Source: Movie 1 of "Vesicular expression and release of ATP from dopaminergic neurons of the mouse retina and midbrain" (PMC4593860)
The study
The authors ask which cells carry VNUT, a transporter that loads ATP into vesicles, and test in freshly dissociated retinal neurons from adult C57BL/6J mice whether a fluorescent ATP marker changes under different solutions.

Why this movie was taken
It is the vehicle control of the live-imaging tests. One dissociated neuron is shown, labelled live with an anti-VNUT antibody (red) and loaded with a fluorescent ATP marker, quinacrine (green). Plain physiological saline (PSS) is added during recording, without a depolarizing stimulus, to check for bleaching, basal vesicle release and slight defocus from the volume change. Single-panel confocal view, 63x oil objective, 37°C. Scale bar 7.5 µm. The caption gives a 30 s interval with PSS added at 15 s, but the printed clock runs from 0 to about 52.7 s, so the exact moment of addition on this clock is unsure.

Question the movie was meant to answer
Does the green signal, particularly near the cell membrane, change over time when only vehicle is added?

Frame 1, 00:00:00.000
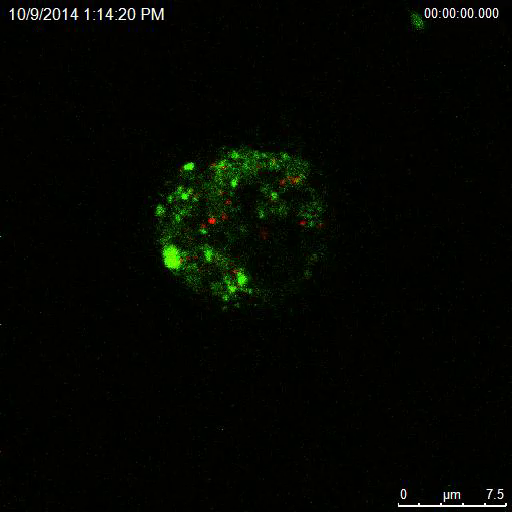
This retinal neuron, rounded to a soma about 12 µm across by dissociation, is storing quinacrine in discrete compartments before any evident response to saline. VNUT normally uses the electrical gradient built by the vesicular proton pump to load cytosolic ATP into vesicles, and calcium-triggered exocytosis can then release it. Quinacrine binds ATP, but as a weak base it also collects in acidic organelles, so its signal marks candidate ATP stores rather than ATP alone.

Quinacrine fills many puncta, several close to the cell edge, over a fainter cytoplasmic haze. The brightest body, at the periphery, is over 1 µm long, far larger than a single synaptic vesicle; it is probably a lysosome or a cluster of vesicles. A large, off-centre region that largely excludes quinacrine is probably the nucleus. Anti-VNUT forms sparser, smaller puncta, mostly beside the quinacrine stores, with slight overlap at a few sites. Because the antibody was applied live, it may report only surface-exposed or internalized VNUT, so limited overlap does not rule out VNUT on the loaded stores.

Saline without a depolarizing stimulus will test whether these stores, especially those near the membrane, hold their quinacrine at rest. A uniform fade would suggest bleaching or defocus; abrupt loss of single peripheral puncta would fit basal release, though movement out of focus could mimic it.

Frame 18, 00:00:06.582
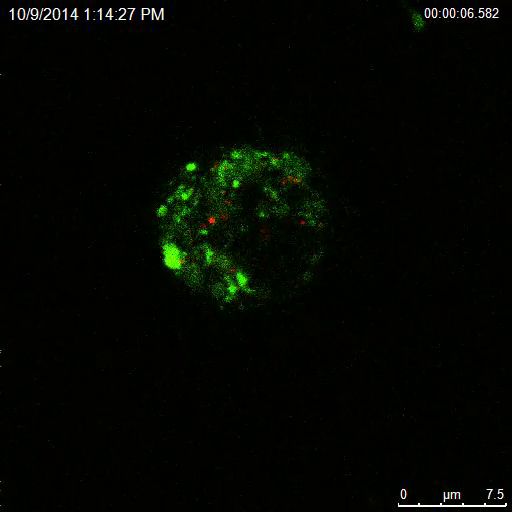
The neuron is holding its quinacrine stores at rest. The large peripheral body and most puncta near the membrane persist, and a few edge stores brighten by about a tenth, so this interval shows neither obvious quinacrine bleaching nor detectable loss of a store by release. It is probably still baseline, although the moment of saline addition is uncertain.

A quinacrine punctum deeper in the soma, near the presumed nucleus, dims by roughly 15% and looks briefly drawn out, but does not vanish. An acidic organelle tilting or slipping slightly within the thin optical section would explain this, and its interior position makes fusion with the plasma membrane an unlikely cause. The cell as a whole moves by less than 0.1 µm, and the bright edge stores keep their places relative to one another to within about 0.05 µm, as expected of large organelles that are tethered or crowded.

The anti-VNUT puncta already lose about a tenth of their signal together. Loss that starts in the first seconds and is shared across the cell fits antibody-dye bleaching better than removal of VNUT.

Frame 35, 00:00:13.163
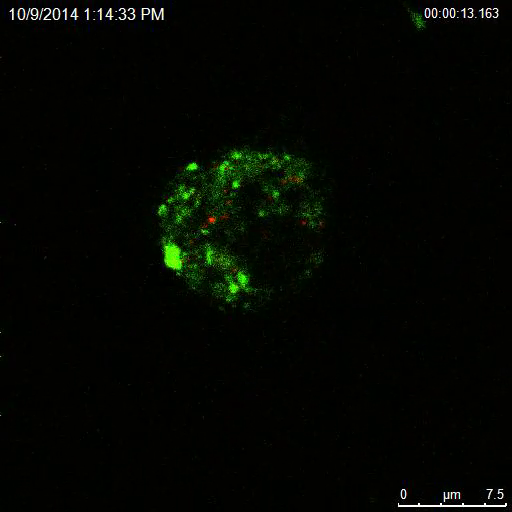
The neuron still retains its quinacrine stores, and the inner punctum that had dimmed shows why dimming alone cannot be read as release. Beside the presumed nucleus it regains its signal over a few seconds and looks compact again, having never disappeared. The same organelle tilting or moving back into the thin optical section is the simplest reading; refilling of an emptied vesicle is possible but less direct.

Near the cell edge, the large body, the main puncta and a close pair of stores persist, and the bright stores keep their positions relative to one another. A broad, faint store between the large body and the presumed nucleus does change: its quinacrine signal climbs by about 30%, while the narrow bar-shaped store touching it stays steady. It is probably an organelle coming gradually into focus, although further quinacrine uptake is possible.

The anti-VNUT puncta lose roughly another sixth of their signal in this interval, in step across the cell, while quinacrine does not fall. That points to bleaching of the antibody dye. There is no convincing basal release, and no distinct response that would mark saline addition.

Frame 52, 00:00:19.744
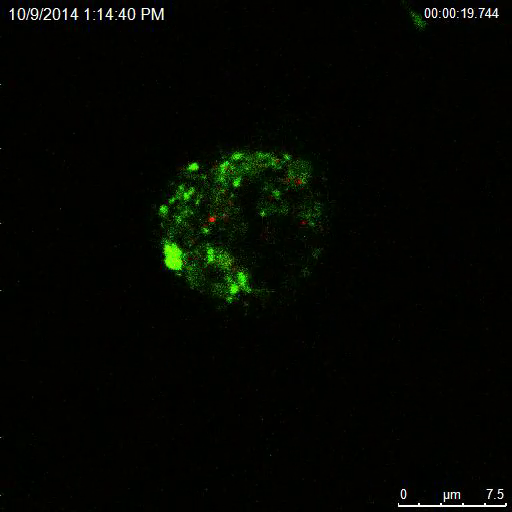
The neuron keeps its quinacrine stores across this interval, which includes 15 s on the printed clock. If saline went in then, it triggered no abrupt loss of peripheral puncta, no focus jump and no change in the cell's slow sideways drift; if the nominal timing does not match this clock, this may still be baseline. A few faint stores beside or beyond the presumed nucleus dip by less than a fifth, no more than the inner one did earlier, so they are weak evidence for a response.

The large peripheral body keeps its outline to within about 0.1 µm, and the close pair near the cell edge keeps its shape, which suggests that these acidic organelles are held in place. The broad store next to the presumed nucleus continues to brighten, by about a fifth, at a pace already under way before 15 s. That continuity argues against saline as its cause and favours gradual entry into the optical section or slow uptake of dye.

The anti-VNUT puncta keep fading together, by about 15% here. Quinacrine near the membrane does not fade, so bleaching is evident for the antibody dye but not for quinacrine.

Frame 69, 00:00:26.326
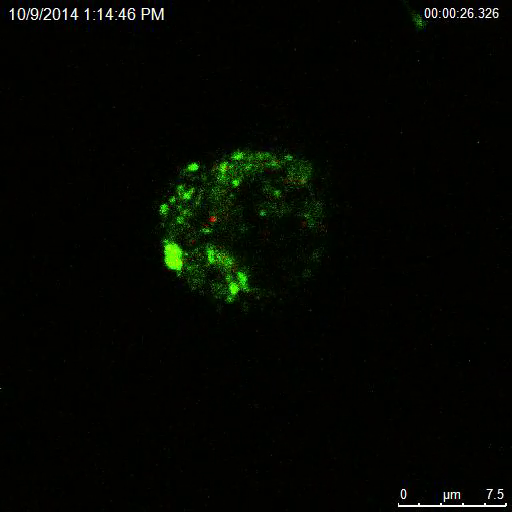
The neuron still holds its quinacrine stores, with no stepwise loss near the membrane and no cell-wide fade. The nominal addition time has now passed by about 11 s; if saline was added then, it has provoked neither detectable basal release nor an abrupt focus shift. The large peripheral body is partly saturated, however, so a modest loss from it could go unseen.

The cell's quinacrine is slowly being redistributed in this section rather than lost. The broad store next to the presumed nucleus gains about another fifth, and the compact member of the close pair also brightens, while the cytoplasm on the far side of the nucleus becomes slightly fainter. Opposite trends on two sides of one soma are what a slow tilt or axial drift would produce, with continuing dye uptake into some acidic organelles as an alternative. The small store beside the brightest anti-VNUT punctum keeps its signal, position and slightly flattened shape.

An anti-VNUT spot on the far side of the soma dims by about 30%, and the brightest anti-VNUT punctum by about a tenth. Because the fading is shared and continues the earlier trend, it is probably bleaching of the antibody dye, perhaps helped on the far side by loss of focus.

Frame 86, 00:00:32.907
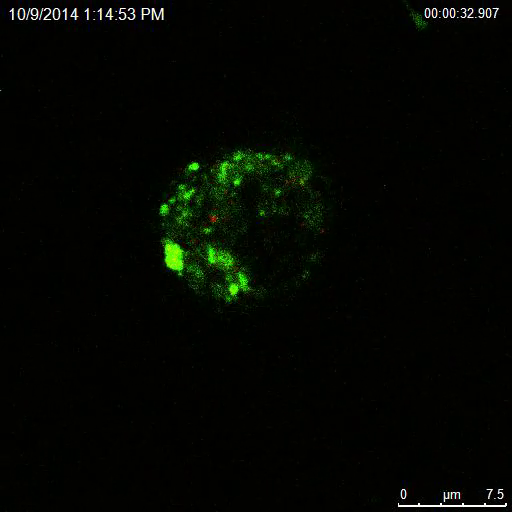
The neuron still keeps nearly all its quinacrine stores, about 18 s past the nominal addition time, so vehicle has produced no detectable wave of release at the membrane. The large peripheral body, the edge puncta and the close pair all persist, and the signal in the outermost micrometre of the cell is steady.

The clearest motion is inside a faint, round compartment about 1.5 µm across, lying about 1 µm from the cell edge beside the large body. A small quinacrine-bright granule stands out within it and shifts by roughly 0.7 µm in about a second, remaining inside the compartment's outline. This looks like a particle moving freely in the lumen of a swollen endosome or lysosome, although a separate organelle passing over a hazy region could look the same. Its coming and going is a caution against reading every vanishing punctum as exocytosis.

One small store, a little over 1 µm inside the cell edge near the peripheral puncta, loses about a fifth of its signal and merges into the haze while its neighbours hold. It has probably slipped partly out of the optical section; slow leakage is possible. The broad store next to the presumed nucleus keeps brightening, and the anti-VNUT puncta keep fading together.

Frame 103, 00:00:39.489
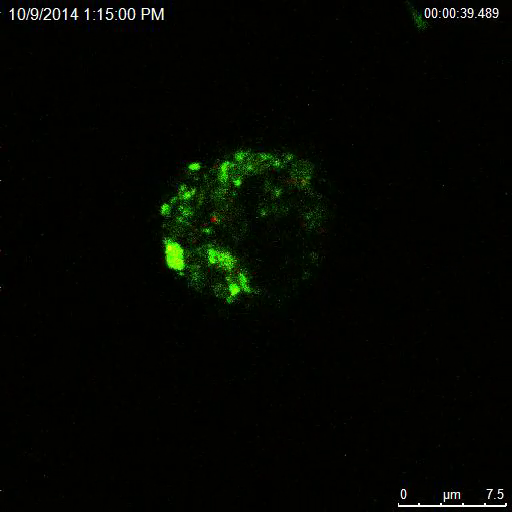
The neuron still keeps its main quinacrine stores about 24 s past the nominal addition time, so saline alone has produced no clear loss near the membrane. The large peripheral body, the bright edge puncta and the close pair persist. The store just inside the edge that had merged into haze stays faint, so whether it moved out of the section or lost dye remains open.

A small interior store beside or over the presumed nucleus loses about a fifth of its signal within the first second or two of the interval and then stays dim; a second one nearby fades more slowly. At the same time the broad store on the other side of the presumed nucleus brightens by about 17%, and the elongated member of the close pair dims slightly while its compact partner stays near saturation. This mixture fits a slight axial shift or tilt that carries some organelles out of the section and others into it. Exocytosis is unlikely for stores this deep in the cell, and the steady signal near the membrane argues against strong quinacrine bleaching.

The brightest anti-VNUT punctum moves by less than 0.1 µm but continues to fade, so sideways drift does not explain its loss of signal; bleaching of its dye probably does.

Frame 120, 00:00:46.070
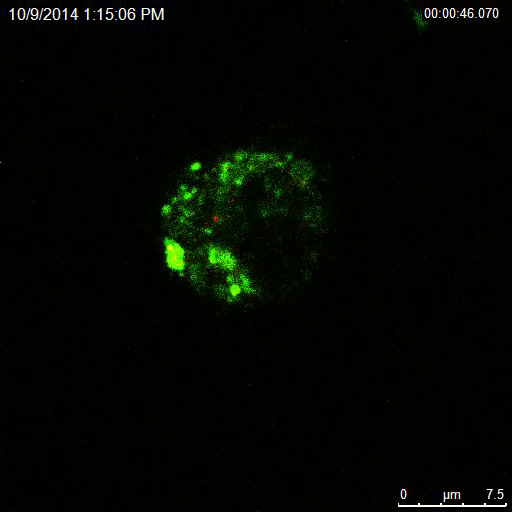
The neuron still holds its quinacrine stores about 31 s past the nominal addition time, with no abrupt loss of a main store near the membrane and no progressive fade there. Single edge stores vary by about a tenth, while the outermost micrometre of the cell as a whole keeps its signal.

Around the close pair, the small extension beneath the compact member dims by about 15%, the elongated neighbour becomes fainter, and a small punctum beside them brightens by nearly a fifth. This probably reflects acidic organelles tilting or shifting relative to the focal plane. The extension lies near the cell edge, so local release cannot be excluded, but nothing here singles it out.

The bright granule is again distinct inside the round, faint compartment beside the large body, and shifts by about 0.5 µm within its outline over a few seconds. Its reappearance in the same compartment supports a particle trapped in the lumen of a large endosome or lysosome.

The two interior stores by the presumed nucleus stay dim without clear recovery, so focus loss and loss of dye both remain possible for them. The brightest anti-VNUT punctum moves with the cell by less than 0.1 µm and keeps fading.

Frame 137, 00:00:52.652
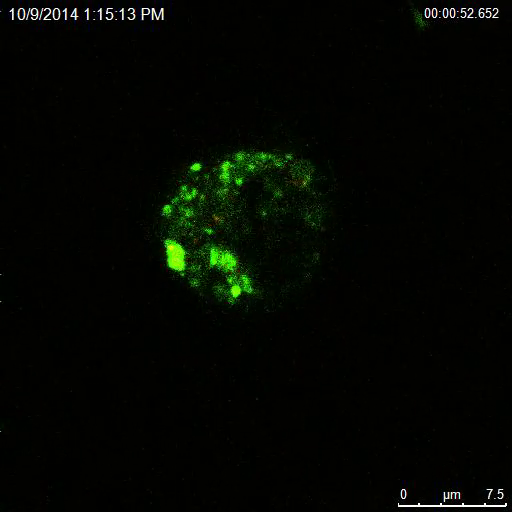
The neuron ends the recording with its main quinacrine stores intact, about 38 s past the nominal addition time. The large peripheral body, the edge puncta and the close pair persist, so saline alone has caused no visible wave of release or cell-wide fade. Loss of a few single vesicles, or a modest loss from the partly saturated large body, could still go undetected.

The broad store next to the presumed nucleus is now about three times as bright as at the start and stands beside the narrow bar-shaped store as a body of similar brightness. These are two neighbouring organelles that were present from the beginning, one of which has come up gradually, rather than one store dividing. In the round compartment beside the large body, the granule fades and returns within a few seconds, as expected of a particle moving in and out of the optical section while confined to one lumen.

The brightest anti-VNUT punctum keeps its place but has lost about two-thirds of its original signal, so the mixture with quinacrine haze at the end reflects weaker antibody signal rather than new colocalization. The gradual, shared fade points to dye bleaching, not VNUT loss. The resting stability of quinacrine near the membrane is the baseline against which loss under depolarization can be judged.

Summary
This dissociated retinal neuron keeps quinacrine in many compartments, several close to the membrane. In VNUT-bearing vesicles, the proton pump's electrical gradient drives ATP uptake (PMC6533569), and calcium triggers release; quinacrine, a weak base, is also trapped in other acidic organelles (PMC4614855). From 0 to 52.7 s, including the nominal saline addition at 15 s, the large peripheral body and main edge puncta persist, with no abrupt wave of loss.

Slow trends run through the whole recording. A broad store between the large body and the presumed nucleus brightens about threefold, starting before 15 s. Quinacrine rises by about 20% on the side holding the large body and falls by over 10% on the nuclear side. The cell drifts steadily by about 0.3 µm. Opposite changes in different regions fit slow tilt or focus drift. Anti-VNUT puncta fade from the first seconds, halving by about 26 s, most simply by dye bleaching.

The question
Largely answered: the signal near the membrane does not fall with vehicle. Signal in the outermost micrometre stays within a few per cent of its starting value, ending slightly higher, and no main edge store drops abruptly. Among 42 stores, only one falls by over 30% within about 2 s, and that is the granule moving inside a round compartment. By the same measure, 17 of 27 stores do so in the study's first depolarization movie and 2 of 30 with cadmium. In that depolarization movie the anti-VNUT signal drops at about the same time and the cell's appearance changes within one frame, so a focus shift may add to its quinacrine loss. Individual stores here are not constant: in the close pair, the elongated member dims by about a quarter while its compact neighbour brightens. Saturation, one optical section and the uncertain addition time leave small releases undetected.

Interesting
First, the broad store brightens throughout without stimulation. It could be accumulating quinacrine, but an organelle entering the section is more likely (moderate confidence). Fast z-stacks would separate these, and bafilomycin, which blocks the proton pump, would test acid-driven uptake.

Second, a bright granule wanders within a faint round compartment about 1.5 µm across, near the cell edge. It is probably a particle loose in the lumen of a swollen endosome or lysosome (moderate confidence). LAMP1 labelling and faster imaging would test this: a trapped particle should diffuse but never leave the outline.

Third, the upper end of the large body gradually gains a mixed signal from the start. Signal in the antibody channel rises wherever quinacrine rises, including in the broad store and the compact store, while true anti-VNUT puncta fade. That favours quinacrine bleed-through over VNUT at this site (fairly high confidence). Quinacrine-only controls at lower gain and VNUT-knockout neurons would settle it.

